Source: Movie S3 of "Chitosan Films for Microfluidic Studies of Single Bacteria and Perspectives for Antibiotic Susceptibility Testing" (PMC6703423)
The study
The authors coat glass slides with thin films of chemically defined chitosan, mount them under commercial microfluidic channels, and test whether bacteria can be held on them, imaged one cell at a time, and used for antibiotic susceptibility testing.

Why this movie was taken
It belongs to the part on antibiotic testing. Escherichia coli K-12 (a laboratory strain) in LB medium sits on a glass slide coated with the chitosan called C5, and ampicillin, an antibiotic that blocks cell wall synthesis, is injected into the channel. The concentration is not given for this movie. Single panel, phase contrast with a 100x objective, no fluorescent marker: cells look dark on a grey background with a bright halo. Experiments were generally run at 25 °C. The printed clock goes from 0 to 142 min over 72 frames, so about 2 min per frame if evenly spaced; antibiotics were added just before imaging. Scale bar 2 µm.

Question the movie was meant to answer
How do the shape, growth and fate of individual E. coli cells on this surface change over time in ampicillin, if at all?

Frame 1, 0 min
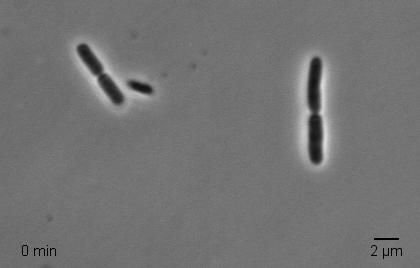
These E. coli are growing rods caught late in their division cycle, with cell walls that still look intact. Each cell holds its turgor pressure inside a thin peptidoglycan mesh between two membranes. To grow, it must cut this mesh and insert new strands: the elongation machinery works along the sidewall, and the FtsZ-guided division machinery builds new poles at midcell. Ampicillin acylates the penicillin-binding proteins that cross-link those strands, while the cutting enzymes carry on. From other work, growing cells are therefore the most vulnerable: depending on dose, they may filament, bulge at weak sites, often midcell, and lyse. Positively charged chitosan probably holds the negatively charged envelopes, so each cell's fate can be followed.

Two pairs of rods are joined end to end at a deep, narrow constriction, about 5.6 and 8.6 µm long in total, so septation was nearly or just complete when the drug arrived; phase contrast cannot show whether the cytoplasms have separated. A single cell, shorter and thinner at about 2 µm, lies beside the smaller pair and may be newborn or slow-growing. All are evenly dark, meaning they retain dense cytoplasm, with smooth sidewalls and no bulges. No drug effect is visible yet, and whether they are still elongating needs later frames.

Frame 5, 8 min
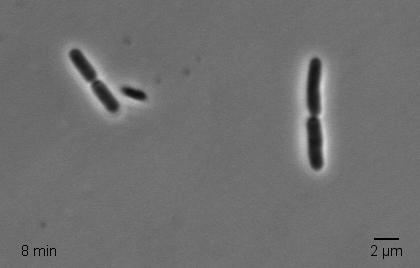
Both pairs are still elongating under ampicillin, so their walls are still letting in enough new material to stretch without giving way. The larger pair lengthens from about 8.6 to 9.0 µm and the smaller by a similar 5%, small gains that build over successive frames and are shared by both daughters. Sidewalls stay smooth, widths stay steady and the cytoplasm stays dense, so turgor is still contained. Probably too few transpeptidases have been blocked so far, or too few uncross-linked strands have accumulated, to weaken the mesh; growth itself will expose the defect, as cutting continues.

The daughters remain end to end, and the larger pair now bends slightly at its junction, as if the poles were hinged by a remaining envelope link; incomplete septation or simple adhesion could both explain this. The short single cell shows no measurable elongation, favouring slow growth or dormancy, although a 5% gain, about 0.1 µm, would be hard to detect.

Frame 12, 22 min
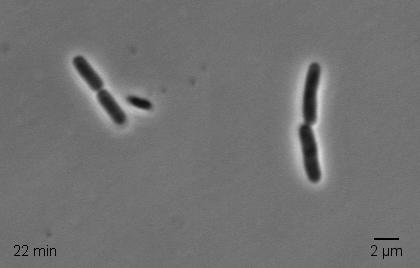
The paired cells keep elongating at roughly their earlier pace, so ampicillin still has not stopped envelope expansion or breached the wall. The larger pair reaches about 9.8 µm along its length, and both of its daughters and the smaller pair gain around 8% in 14 minutes. Widths stay steady, with no bulge or loss of dense cytoplasm. Without an untreated control, partial slowing cannot be excluded.

In the larger pair, the joint kinks progressively and the two new poles slip sideways past each other. This favours completed septation over a shared cytoplasm, though an outer-envelope link could remain. Growth against ends held by chitosan probably buckles the pair at this weak joint; the outer ends still move apart, so adhesion resists growth only partly. No new constriction is clear in any daughter.

The short cell still shows no measurable elongation, although growth matching its neighbours should now be detectable, strengthening the case for slow growth or dormancy.

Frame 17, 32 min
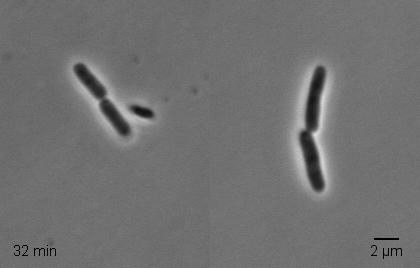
The paired cells continue to expand their walls after half an hour with ampicillin. The larger pair grows from about 9.8 to 10.4 µm and the smaller by a similar 6-7%, roughly 0.6% per minute as before, so growth shows no progressive slowing. Widths remain even and the cytoplasm dense, without bulges. Sidewall synthesis therefore probably still produces enough cross-links to bear turgor. The dose may be low, key transpeptidases may not yet be saturated, or damage may be accumulating below what phase contrast can reveal.

No daughter shows a clear new constriction. Each has lengthened only about 20% since the start, so this cannot yet distinguish blocked division from an ordinary wait for the next cycle. The larger pair's joint kinks only slightly further, as its daughters lengthen while remaining in contact.

The short cell does not lengthen beside its growing neighbours; its outline is if anything about 5% shorter than at the start. This is consistent with dormancy or non-viability; its dense cytoplasm shows only that it has not lysed.

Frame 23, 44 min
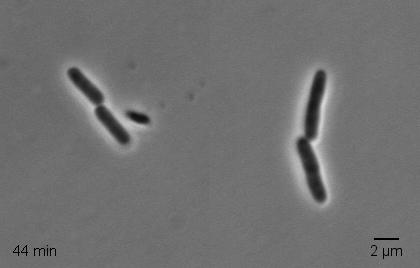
The four paired cells keep extending their walls at an almost unchanged rate, so 44 minutes of ampicillin has not exhausted the cross-linking that lets a rod elongate under turgor. The larger pair grows from about 10.4 to 11.2 µm and the smaller by a similar 7%. About 0.6-0.7% per minute implies a doubling time of 100-120 minutes. In the study's film of E. coli K-12 growing on the same chitosan without antibiotic, cell area doubles in about 53 minutes, so these cells grow about half as fast; partial inhibition, a difference in temperature or recovery from handling could each explain it. Steady widths and dense cytoplasm argue against widespread wall weakening.

In the larger pair, the new poles slip slightly further past each other, strengthening the case for completed septation. One of its daughters has uneven density and perhaps a faint waist near midcell; this could be early constriction, but segregating nucleoids or a slight bend could look the same. If it deepens, the division machinery is still working; if not, filamentation becomes likelier.

The short cell again does not grow; its outline has shortened by about 6% since the start.

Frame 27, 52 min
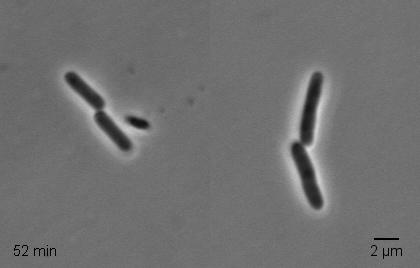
The paired cells carry on building sidewall, so 52 minutes into ampicillin the elongation machinery still cross-links well enough to bear turgor. The larger pair grows from about 11.2 to 11.7 µm, the smaller by at least as large a fraction, with no bulging, widening or loss of dense cytoplasm. If the drug is damaging the mesh, that damage remains too small to deform the rods.

The larger pair's daughter with uneven density keeps a dark zone near midcell flanked by paler stretches through the whole interval, so the pattern is more than flicker. Nucleoids usually look paler than protein-rich cytoplasm in phase contrast, so this cell has probably separated its chromosomes and left a DNA-poor gap where a division ring could assemble. Its faint waist does not clearly deepen, so replication and segregation may be proceeding without septation, but eight minutes is too short to call division blocked.

This pair kinks slightly more as it grows. The short cell is unchanged.

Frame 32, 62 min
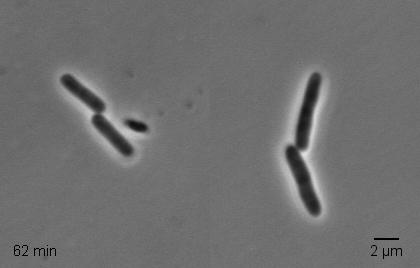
The four paired cells still insert load-bearing wall after an hour in ampicillin. The larger pair grows from about 11.7 to 12.3 µm, and the smaller by at least as large a fraction, with steady width and dense cytoplasm. Both pairs are now more than 40% longer than at the start without bulging, so sidewall cross-linking is probably little inhibited, or its margin of safety has not run out.

Division looks less certain. In the larger pair's unevenly dense daughter, now about 6 µm long, the dark midcell zone persists but the faint waist does not clearly deepen. In other work, β-lactam doses that block the septal transpeptidase PBP3 can stop septation while elongation continues. That fits here, as does a slow normal cycle.

The larger pair kinks a little more, and the smaller pair's new poles also slip slightly sideways, suggesting its daughters too are no longer rigidly joined. The short cell remains unchanged.

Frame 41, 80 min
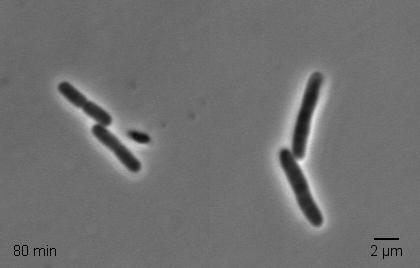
One cell of the smaller pair is now dividing, so its divisome can still cut and rebuild wall at midcell after 80 minutes in ampicillin. A shallow waist appears from about 72 minutes and deepens sharply by 80, pinching this roughly 5 µm rod into near-equal halves without a bulge; its sister shows only a faint waist. Inward growth needs PBP3 to cross-link septal strands, so enough of it probably remains active here. This weakens my earlier suggestion of a general division block, though completed separation is not yet shown.

The larger pair grows by about 12% to nearly 14 µm, still even in width, but neither cell, each near 7 µm, constricts clearly. Partial PBP3 inhibition could delay them. They began longer and have added 2.5-3 µm each, only slightly more than the dividing cell, so ordinary size control also fits. From about 74-78 minutes one of them looks paler at its outer pole while its body stays dense, probably because that end is lifting out of focus.

Both pairs' poles slip further past each other. The short cell does not grow; its outline is now about 13% shorter than at the start, through real shrinkage or gradual tilting.

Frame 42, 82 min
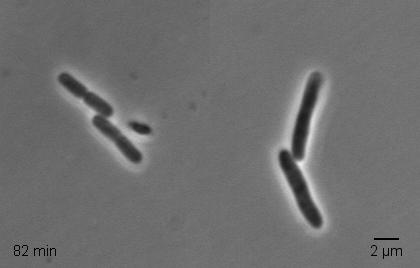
Both cells of the smaller pair now appear to be dividing, so the divisome is working in sister cells at nearly the same time after 82 minutes in ampicillin. The cell that pinched first has a sharper cleft, with rounding shoulders and its two halves slightly offset, as expected if septal wall is being cut and remodelled into new poles; whether the cytoplasms have separated remains unresolved. The faint midcell waist in its sister is now more distinct. Near-synchrony fits sisters that inherited similar sizes and cell-cycle timing, and it strengthens the case that PBP3 retains enough activity for septation, at least in this pair.

The larger pair's longer cells still show no definite constriction, and two minutes is too short to measure their growth or call division blocked. No cell bulges or lyses. The smaller pair, the short cell and nearby specks jump together by about 0.7 µm while the larger pair stays put. A sharp seam also runs between the two groups, so they were probably recorded or cropped separately and joined. Their true distance is therefore unknown, and they may not have met identical drug or flow conditions.

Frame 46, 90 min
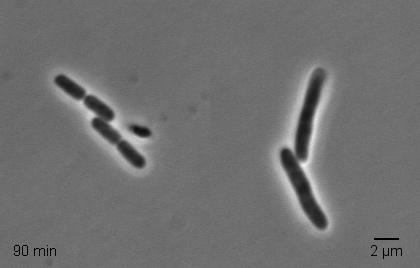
Both cells of the smaller pair have now pinched into four near-equal daughters, so ampicillin has not stopped them building septa and remodelling wall into new poles. The first cell's halves sit farther apart and out of line, and its sister's waist sharpens by about 86-88 minutes into a deep cleft. Each daughter is about 2.7-2.9 µm, close to the pair's starting cell length, so size control still appears to work. The rounded new poles suggest septation is complete or nearly so.

This pair has nearly doubled in length in 90 minutes, a doubling time of about 100 minutes, much like the larger pair's.

The larger pair keeps elongating, from about 14.1 to 14.8 µm. Each cell has now added roughly 3 µm, more than the smaller cells had when they pinched, yet neither shows a clear constriction. That weakens ordinary size control as an explanation; partial PBP3 inhibition or cell-to-cell variation remains possible. No cell bulges or lyses. The short cell does not grow, and its outline stays about 13% shorter than at the start.

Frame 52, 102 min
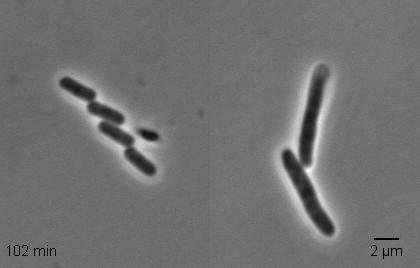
The smaller pair's four daughters have become separately hinged, growing cells, so septation there was probably completed despite 102 minutes in ampicillin. Each lengthens by about 11%, from 2.7-2.9 to 3.0-3.2 µm, and the chain shifts into a staggered, overlapping row as new poles slide past each other at every junction, including the most recently pinched one. Cells still sharing a septum could hardly do this, though adhesive or outer-envelope contact may remain. Steady widths suggest the new poles and sidewalls bear turgor well.

The larger pair grows from about 14.8 to 16 µm, a little more slowly in proportion than the other lineage, and its cells, now near 8 µm, still show no waist. One keeps several darker bands between paler stretches, probably gaps between segregated nucleoids, so chromosome segregation seems to be outpacing division. This favours mild filamentation, through partial PBP3 inhibition or natural variation. Its partner's outer pole, already rather pale, darkens again at 100 minutes and pales strongly at 102. Such a quick reversal fits a tilted end moving in and out of focus, not leakage.

No cell bulges or lyses. The short cell does not grow; its outline is about 17% shorter than at the start.

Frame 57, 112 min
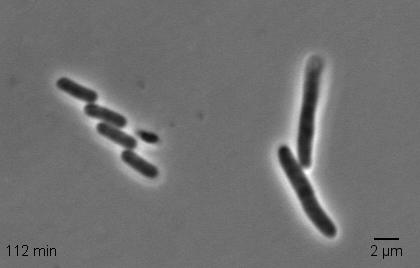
All six growing cells keep inserting load-bearing wall, and only division still separates the two lineages. The smaller pair's four daughters lengthen to about 3.2-3.4 µm with even width and no new waist, as expected early in a new cycle. This suggests that septation in ampicillin left them with sound poles.

The larger pair grows by a similar fraction, 6-8%, from about 16 to 17.3 µm, so any slowing is slight. It has now doubled in length since the start, yet neither cell, at 8-9 µm, has a definite constriction. Banded density persists in one, favouring continued chromosome segregation. Elongation without septation fits partial PBP3 inhibition, but one undivided pair cannot exclude natural variation or different local conditions from those of the dividing lineage.

One long cell's outer pole stays pale while its body remains dense and lengthens, supporting a tilt out of focus over leakage. Its inner pole slides farther along its sister, whose body remains bent, probably because growth pushes against surface adhesion. No cell bulges or lyses. The short cell does not grow; its outline is about 20% shorter than at the start, although it keeps its dense core.

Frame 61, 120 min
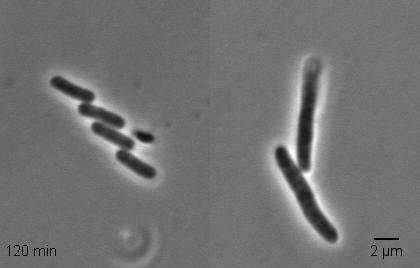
After two hours in ampicillin, all six growing cells are still cross-linking enough sidewall to lengthen without giving way, so this exposure has not caused lysis in either lineage. The smaller pair's four daughters grow to about 3.4-3.7 µm, with even width and no distinct new waist. They remain below the roughly 5 µm at which their mothers pinched, so this looks like an ordinary wait between divisions.

The larger pair extends from about 17.3 to 18.3 µm. Its two cells, now near or above 9 µm, are well past that length without a definite constriction, strengthening the case for filamentation, although its cause is still open.

One long cell's outer pole remains pale, now with a ring-like edge, while its body stays dense and lengthens. Tilt away from the surface remains likeliest, but cytoplasm drawing back from the polar wall is possible; whole-cell leakage does not fit.

The short cell still shows no growth, and its outline has lost about a quarter of its starting length.

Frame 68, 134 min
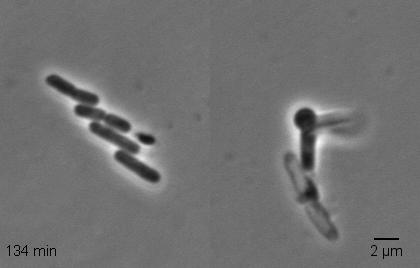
Ampicillin's damage now breaks through in the larger pair, where both filaments fail at midcell. Tiny wall protrusions appear there by 126-130 min, are obvious bulges by 132, and two minutes later one cell has lysed, leaving a pale, rod-shaped ghost with dense residue at the break. In its sister, the bulge becomes a dense sphere, so membrane there probably still contains cytoplasm. Its outer pole, long pale, came back to darker contrast at 132, so it had probably been tilted and had not leaked. By 134 that outer half has swung sharply sideways and out of focus; whether it has emptied is unclear.

Fast bulging followed by minutes of swelling and then lysis is known for E. coli under cephalexin and ampicillin (PMC8372035). Failure at the expected division site suggests that a divisome had assembled and was short of cross-linking: hydrolases may have opened wall there, or the site may never have been reinforced. Loss of the synthase PBP1b, for example, makes division sites prone to osmotic lysis (PMC13423804).

In the smaller lineage, one daughter waists at about 124-126 min and now has a deep midcell cleft, and another has a waist, both near 4.2 µm, shorter than their mothers were. Neither bulges, so this lineage still builds septa; whether it tolerates the drug or met less of it is unresolved. The short cell has not grown or lysed.

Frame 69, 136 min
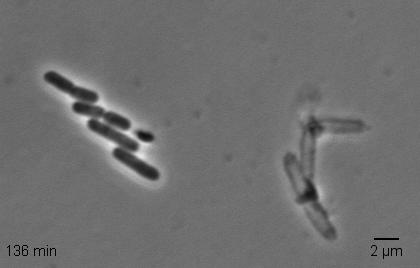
The second filament has now lysed too, completing the larger pair's death within about ten minutes of its first visible wall protrusions. Its dense midcell sphere, roughly twice the rod's width, held cytoplasm at 134 min; two minutes later the sphere is gone and the adjoining half is a pale ghost. Their simultaneous emptying suggests a shared cytoplasm. Membrane bulging through the wall gap probably stretched until turgor ruptured it. A faint smudge beyond the break may be expelled contents or membrane debris.

The outer half, now back in focus, is also empty, though its blur earlier hides exactly when it drained. Both halves keep straight, rod-shaped outlines, evidence that most of the sacculus survived and failure was local. Dense residue remains at both breaks, perhaps collapsed membrane with trapped cytoplasm or DNA.

The smaller lineage stays dense and unbulged, its cleft and waist little changed over two minutes. The short cell is unchanged over this interval.

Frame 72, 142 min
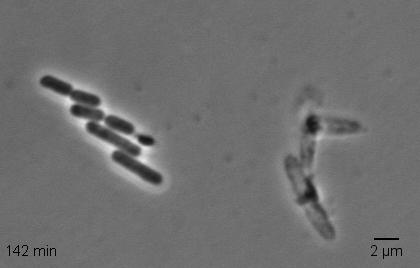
The surviving lineage is finishing another round of division after 142 minutes in ampicillin, so its divisome still closes septa and shapes poles that hold turgor. The cell that had only a waist now has a deep cleft, and the halves of its already cleft neighbour sit farther apart, giving four daughters of about 2.4-2.7 µm; full separation is likely but unproven. They are slightly shorter than the cells that began the movie, the opposite of what a division delay would give. Their two relatives lengthen to about 4.3-4.8 µm, with no clear waist. Growth in this lineage has quickened from about 0.6% to about 0.9% per minute, which argues against steadily accumulating inhibition; the larger pair showed no such quickening before it lysed. Recovery from handling or falling local drug could explain this, as could tolerance.

The lysed filaments remain as pale, rod-shaped ghosts. Residue at one break becomes more compact, and an arc-like outline beyond it could be a remnant of the burst membrane bulge.

The short cell never grew or lysed, as expected of a dormant or already dead cell, but its dense outline has shortened steadily by about a third, through shrinkage or gradual tilting. The two growing lineages met different fates, but they come from separate parts of a joined picture, so equal exposure cannot be assumed; whether the survivors would lyse later is unknown.

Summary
*E. coli* rods grow by cutting and re-cross-linking a peptidoglycan mesh that resists turgor; ampicillin inhibits the cross-linking while cutting continues. Both pairs of cells nevertheless elongated smoothly from the start, doubling in about 100 minutes, roughly half as fast as in the study's drug-free film on the same chitosan. In the smaller pair, both cells pinched at midcell by 80-82 min and made four separately hinged daughters by 90-102 min. Two of these pinched between about 124 and 142 min, so sidewall and septal synthesis both stayed functional.

The larger pair grew from about 8.6 to 18.3 µm by 120 min without clear constriction, while one cell's density bands suggested continued chromosome segregation. Wall protrusions appeared at midcell by 126-130 min and bulged by 132; the two filaments lysed by 134 and 136 min, leaving rod-shaped ghosts. Wall cutting at division sites probably outran cross-linking until turgor ruptured the exposed membrane.

A short cell beside the smaller pair never grew. Its dense outline shortened steadily by about a third, through shrinkage or gradual tilt.

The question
Partly. In this ampicillin movie, the cells met three fates: filamentation, midcell bulging and lysis; continued growth and division; or no growth. The frames at 0, 44 and 112 min show the larger pair elongating without dividing, those at 128-136 min show bulging and lysis, and 142 min shows the ghosts. The frames at 82, 112 and 142 min show the smaller pair multiplying.

The sequence and local site of failure fit β-lactam action well: membrane bulging, minutes of swelling, then lysis is known for ampicillin and cephalexin (PMC8372035). But the two lineages lie on either side of a seam, in picture halves that shift and brighten independently, so equal drug exposure is not shown. The dose is unknown, and the drug-free film may differ in temperature or handling. The movie therefore cannot say how much the drug slowed growth, why one lineage survived, or whether it would lyse later.

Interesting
Fate followed lineage: both long sisters lysed within about two minutes of each other, while every descendant of the smaller pair survived. Inherited size, cell-cycle state or PBP and hydrolase levels could set tolerance; so could resistance, or different local exposure, because lineage and image area are confounded. Confidence is low with two lineages. Compare lysis times of sisters and unrelated cells within one field, and regrow survivors to measure their MIC.

Both filaments failed at midcell without a clear earlier waist, suggesting that an assembled but stalled divisome weakened the wall. Division sites lacking the synthase PBP1b are prone to osmotic lysis (PMC13423804), and losing several amidases delays β-lactam lysis (PMC7082316). Confidence is moderate. Image FtsZ and fluorescent D-amino acid incorporation, and test whether blocking FtsZ assembly or deleting septal amidases delays or moves the bulges.

The smaller lineage accelerated from about 0.6% to 0.9% per minute and its second round of division came at shorter lengths, about 4.2 µm against 5, while the larger pair kept growing at about 0.6-0.7%. Recovery from handling, local drug loss or tolerance could explain this. The change is fairly clear; its cause is not. Compare untreated cells, continuously refreshed ampicillin and a flow tracer, and measure drug remaining in the channel.

